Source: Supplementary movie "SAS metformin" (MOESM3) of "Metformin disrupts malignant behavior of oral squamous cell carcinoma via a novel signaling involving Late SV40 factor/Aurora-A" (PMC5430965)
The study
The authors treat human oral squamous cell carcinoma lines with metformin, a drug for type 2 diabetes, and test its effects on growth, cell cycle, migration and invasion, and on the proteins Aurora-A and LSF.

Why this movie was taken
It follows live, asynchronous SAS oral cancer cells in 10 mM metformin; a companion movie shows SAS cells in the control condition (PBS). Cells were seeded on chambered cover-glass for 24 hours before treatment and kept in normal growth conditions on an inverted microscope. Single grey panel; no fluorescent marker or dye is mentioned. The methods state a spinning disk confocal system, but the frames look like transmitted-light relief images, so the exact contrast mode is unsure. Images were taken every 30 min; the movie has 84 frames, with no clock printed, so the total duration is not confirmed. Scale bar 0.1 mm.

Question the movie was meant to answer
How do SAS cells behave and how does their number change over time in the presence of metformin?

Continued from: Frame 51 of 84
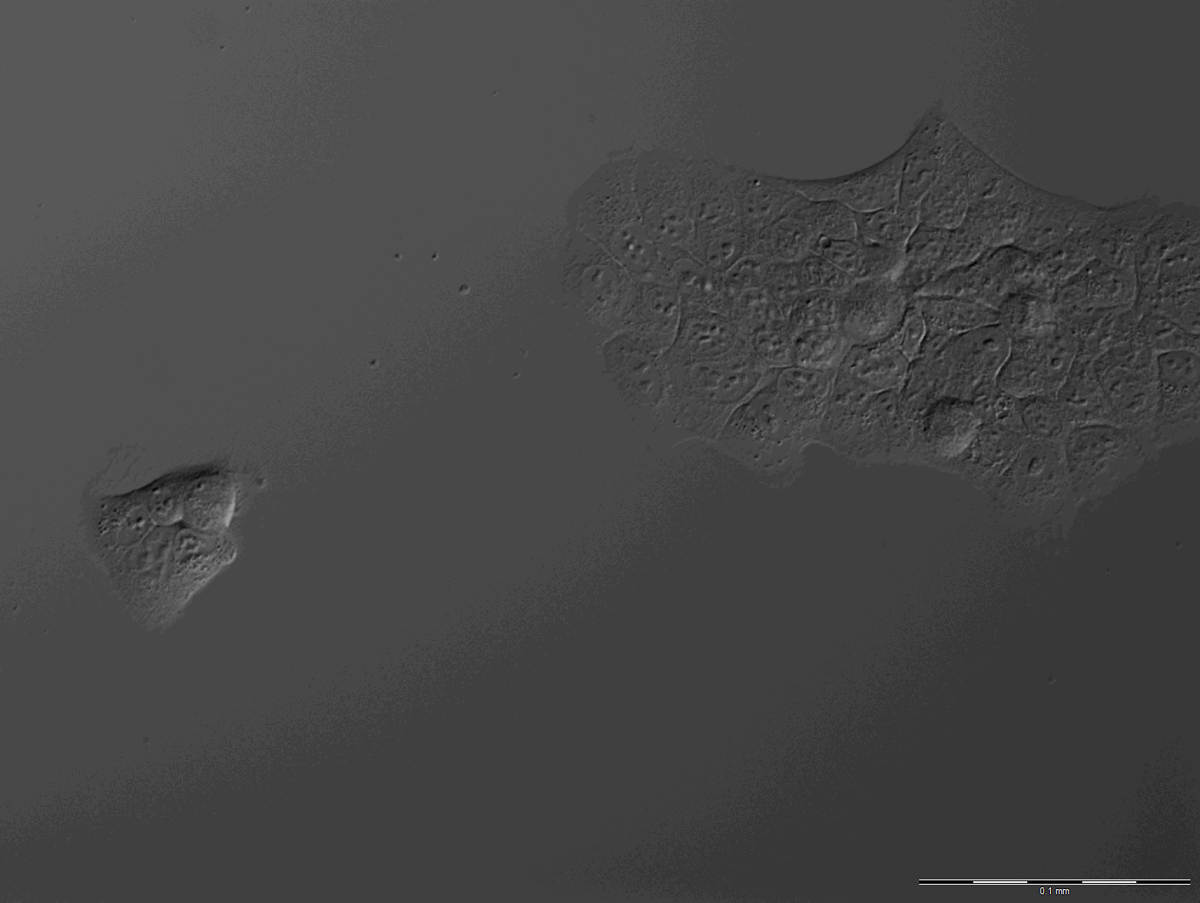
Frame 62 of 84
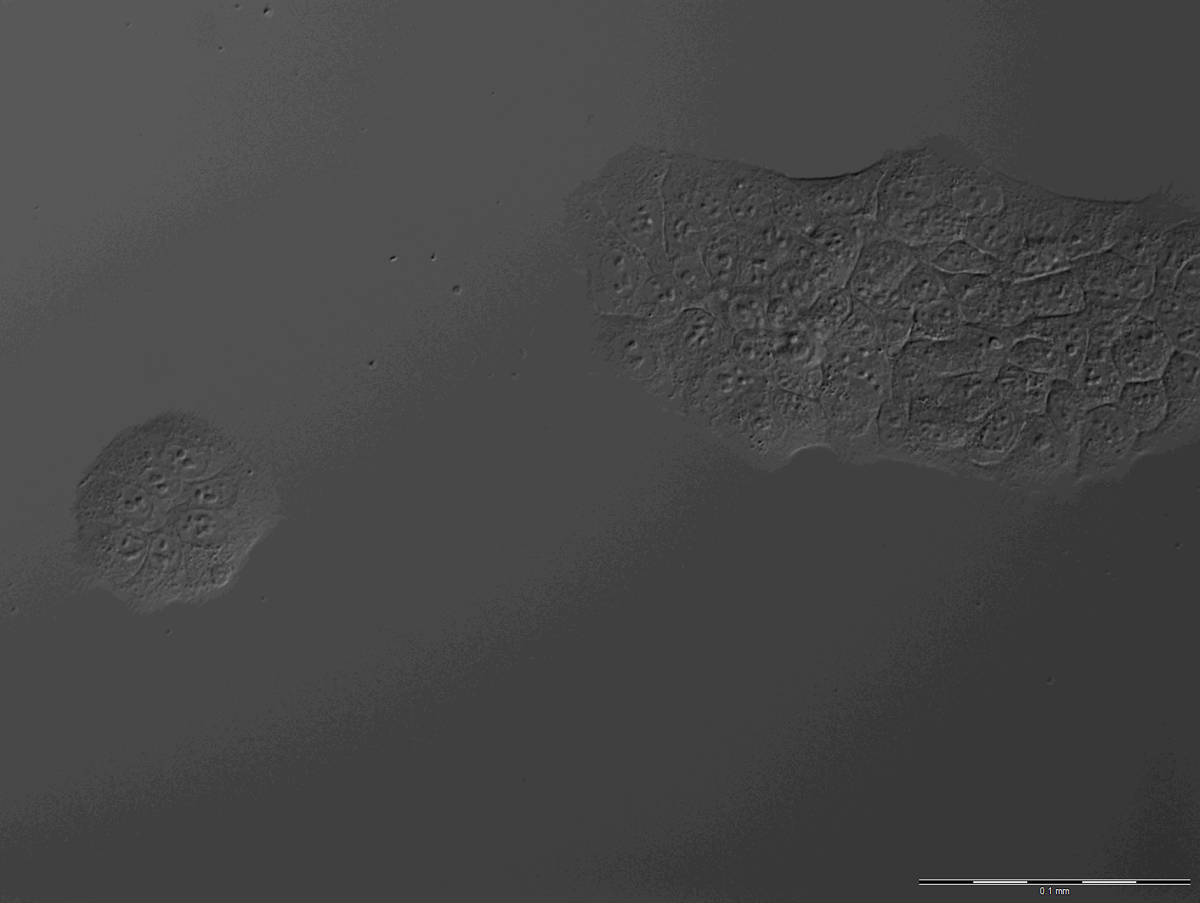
The small island grows by two more probable divisions, from five nuclei to seven. The cell domed last time flattens within half an hour, and by 26 hours two nuclei lie there, six in all. Half an hour later a cell at the lower rim domes to about 25 µm, then flattens, and by 27.5 hours two adjacent nuclei replace one. No cleavage is seen. The island then spreads into a near-circle about 75 µm across and stays put for 2.5 hours. Lamellae around most of its edge probably pull evenly, so no leader sets a direction; whether metformin contributes is unknown.

In the joined sheet, the smooth rounded cell splits into two grooved balls at about 25.5 hours and the ridges around it vanish. Half an hour later the granular cell near the lower rim is cleft, then flattens. Beside the notch, a cell loses its nucleoli, rounds, and by about 30 hours two cells face each other across a new junction. All three are likely divisions.

Nearby, a cluster of heaped cells gains a deep-relief body from about 28.5 hours. The pointed upper corner blunts by about 13 µm and its arcs shallow, suggesting reduced rim tension. Most cells stay flat and closely joined.

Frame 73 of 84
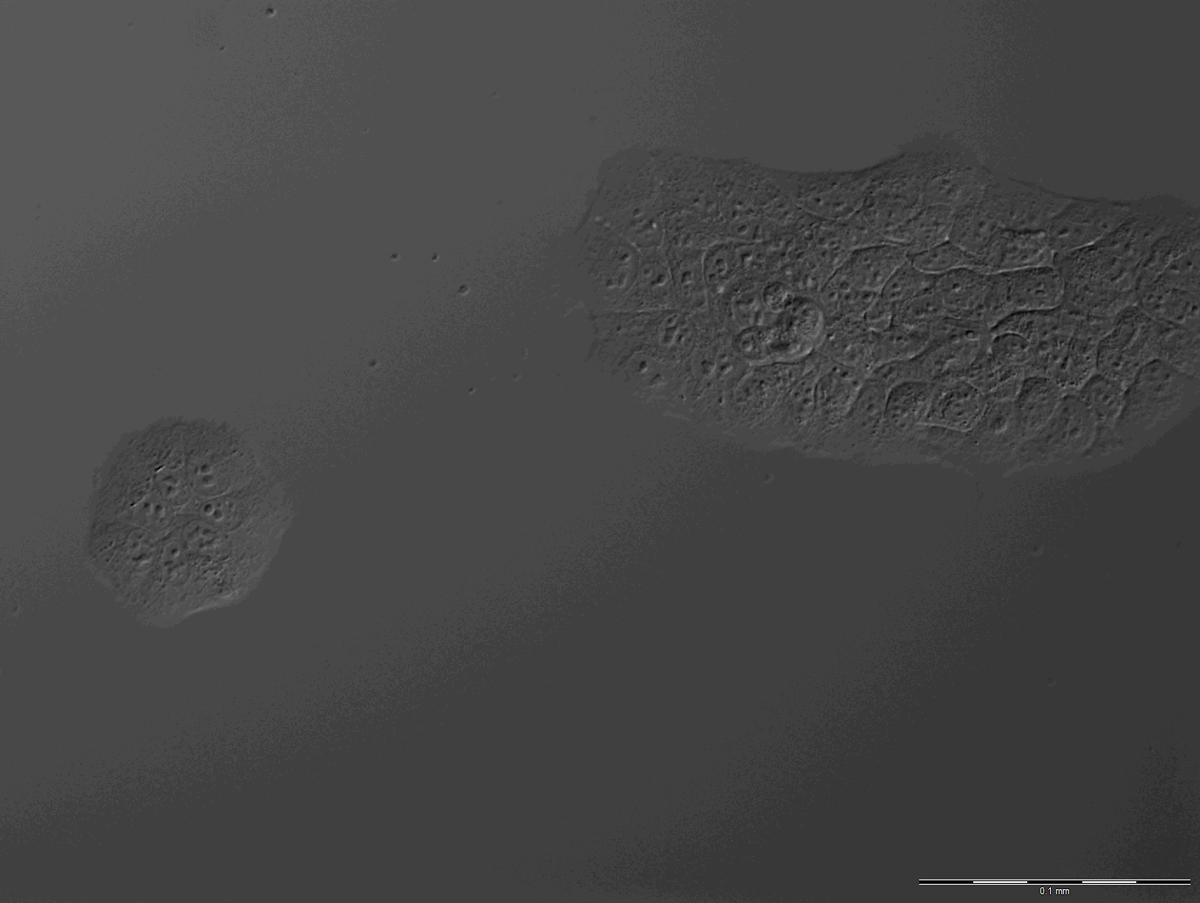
The joined sheet now relaxes its lower rim while a heap builds inside it. The notch fills within about an hour as rim cells spread, probably by lamellar crawling, leaving a smooth border. Just inside it, a cell domes and becomes a granular ball about 20 µm wide; half an hour later two bodies stand there with a deep groove between them, and these are flat within another half hour. This is a probable division at about 33.5 hours, still completed in roughly 1 to 1.5 hours.

Further inside, clustered rounded bodies already raised at 30.5 hours persist for about 5.5 hours, ending with a smooth crescent around deep, round hollows. Some cells in the cluster keep nucleoli, so not all are dying. The cluster outlasts every mitosis and contraction seen here. It could be cells piling up or being extruded, a vacuolated or dying cell, or one cell engulfing another (entosis, which glucose starvation is known to induce in cultured cells [PMC5601622]); these frames cannot decide.

The small island remains nearly circular, about 75 µm across, with seven nuclei and almost no travel. Its growth has visibly paused by 36 hours, but seven cells are too few to attribute that to metformin.

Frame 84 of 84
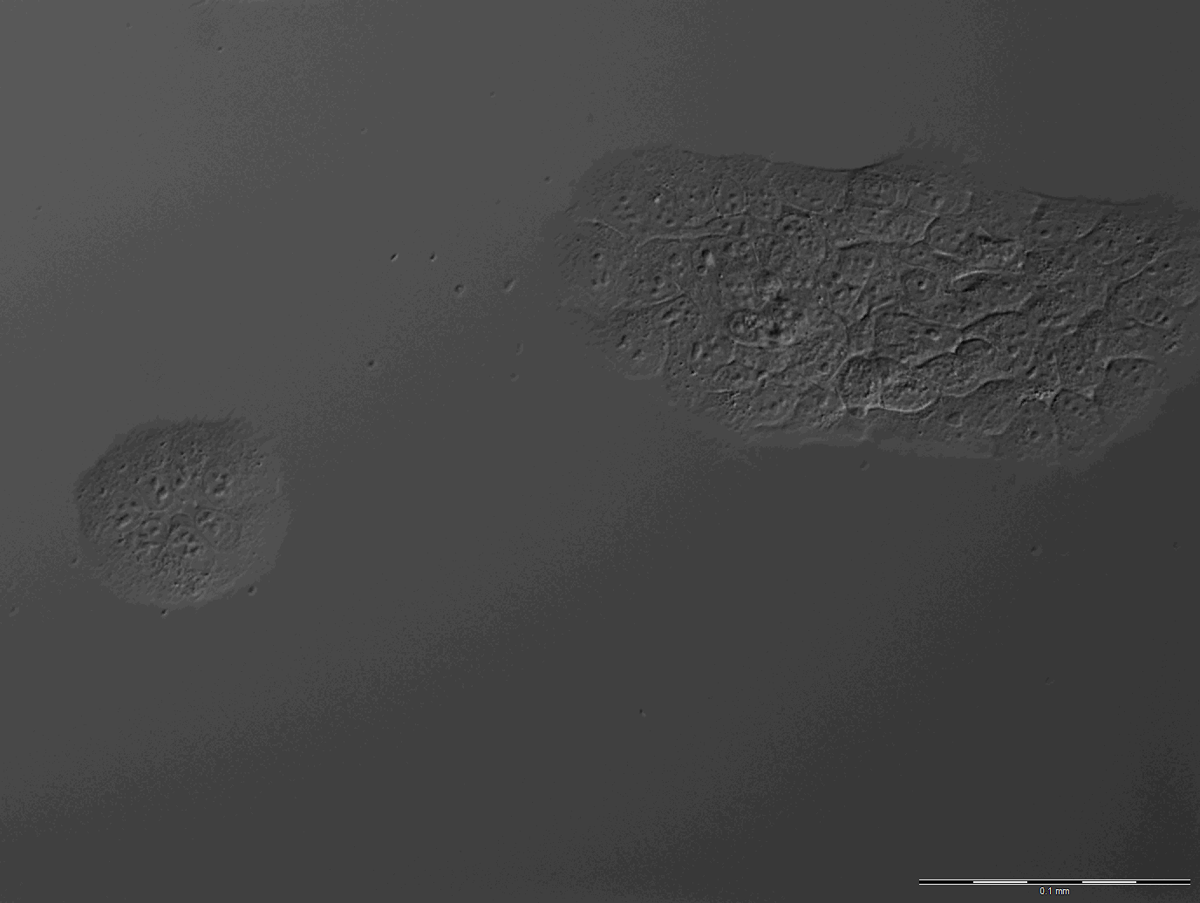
SAS cells can still divide at about 38 hours in metformin. Between the heap and the lower rim, a cell swells, loses its nucleoli and becomes a ball with a central band, probably a metaphase plate; half an hour later it is two bodies with a deep groove between them, then two small, flat cells. From ball to flat daughters takes about an hour, so mitotic passage is not visibly prolonged.

The heap beside it changes more slowly. Its smooth crescent breaks up within an hour, returns at times up to the last half hour, and the site ends as a compact, granular cluster of small, dark bodies. It has now lasted about 11 hours, far longer than the divisions. Breakdown of a dying, extruded or engulfed cell is therefore likelier than mitosis, though a neighbouring cell in the heap keeps its nucleoli, and membranes and lysosomes are not resolved.

Just inside the lower rim, a pair of cells stays raised and ends as two apposed bodies behind a thick ridge. They were already side by side at 36 hours, so this is not clear evidence of division. The free end advances up to 10 µm while its lower corner draws back.

The small island remains near-circular with seven nuclei. At about 41.5 hours in metformin, SAS cells remain largely adherent and cohesive.

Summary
SAS carcinoma cells keep epithelial cohesion while crawling, contracting and dividing. Lamellae push island rims outward, while actomyosin, inferred from taut arcs and ridges, pulls through adhesions and junctions. Through the first 5 hours in metformin the islands stay motile. Leader cells leave the central island at about 5.5 hours, reach the large island by 8 hours and help merge the two into one sheet by 10 hours.

The first probable division comes at about 5–7 hours and another at about 9 hours; cleavage is plainly visible from about 11 hours. About twenty clear or probable divisions can be followed, mostly between 10 and 30 hours, with the last found at about 33.5 and 38 hours. Nucleoli fade, the cell rounds, and two bodies separate and flatten within about 1–1.5 hours. A few roundings leave no daughters that can be assigned.

The small island goes from four nuclei to five by 21.5 hours, six by 26 and seven by 27.5 hours, then stays nearly circular with no further increase for about 14 hours. In the sheet, one abnormal cluster persists from about 28.5 to 41.5 hours, while most cells remain flat and attached.

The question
In 10 mM metformin, SAS cells stay mostly adherent and cohesive, and many enter and complete mitosis without long arrest (frames 16–20, 22–24, 27–30, 30–34, 42–44, 51–53 and 75–78). Number still rises modestly: the small island goes from four to seven nuclei, less than one doubling in about 41.5 hours. Covered area grows from about 23,000 to 34,000 µm² by 10 hours, mainly by spreading, then falls slightly to 31,000 µm². In the companion PBS movie it rises about fourfold, from roughly 25,000 to 100,000 µm², and much of the field fills with cells. This fits restrained expansion under metformin, but it is one field per condition, the PBS field also receives cells from its edges, and area is not cell number. Widespread death is not seen in metformin. Other oral carcinoma lines arrest in G0/G1 at 20 mM metformin (PMC3518152), which would mean fewer entries into mitosis rather than a block within it; nothing here reports cell-cycle phase, Aurora-A or LSF.

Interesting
1. The small island divides three times in about 27.5 hours, then not at all for 14 hours, and over the same period changes from wandering to round and stationary. Fewer cells entering the cycle, falling ATP, changed adhesion or balanced protrusion around more cells could explain it. I am confident of the change, not of metformin's role. Tracking size-matched islands in PBS and metformin, with cell-cycle, actin and ATP reporters, would test this.

2. The joined sheet gets denser without gaining ground: its free end lies about 50 µm behind its 8-hour position by 15–17 hours, and its area falls about 15% from 9.5 hours to the end although its cells keep dividing, whereas the PBS sheet keeps expanding. Junctional tension may compact it, or protrusion may weaken. The retreat is clear, the cause a guess. Myosin inhibition, traction-force imaging and nuclear counts could test it.

3. The cluster with deep, round hollows ends as granular, dark bodies after about 13 hours. Entosis, vacuolation or a dying, extruded cell are all possible; my confidence in any one is low. Membrane, LC3 and lysosome labels with caspase and ROCK inhibitors could separate them, and counts in both conditions would test a link to metformin.

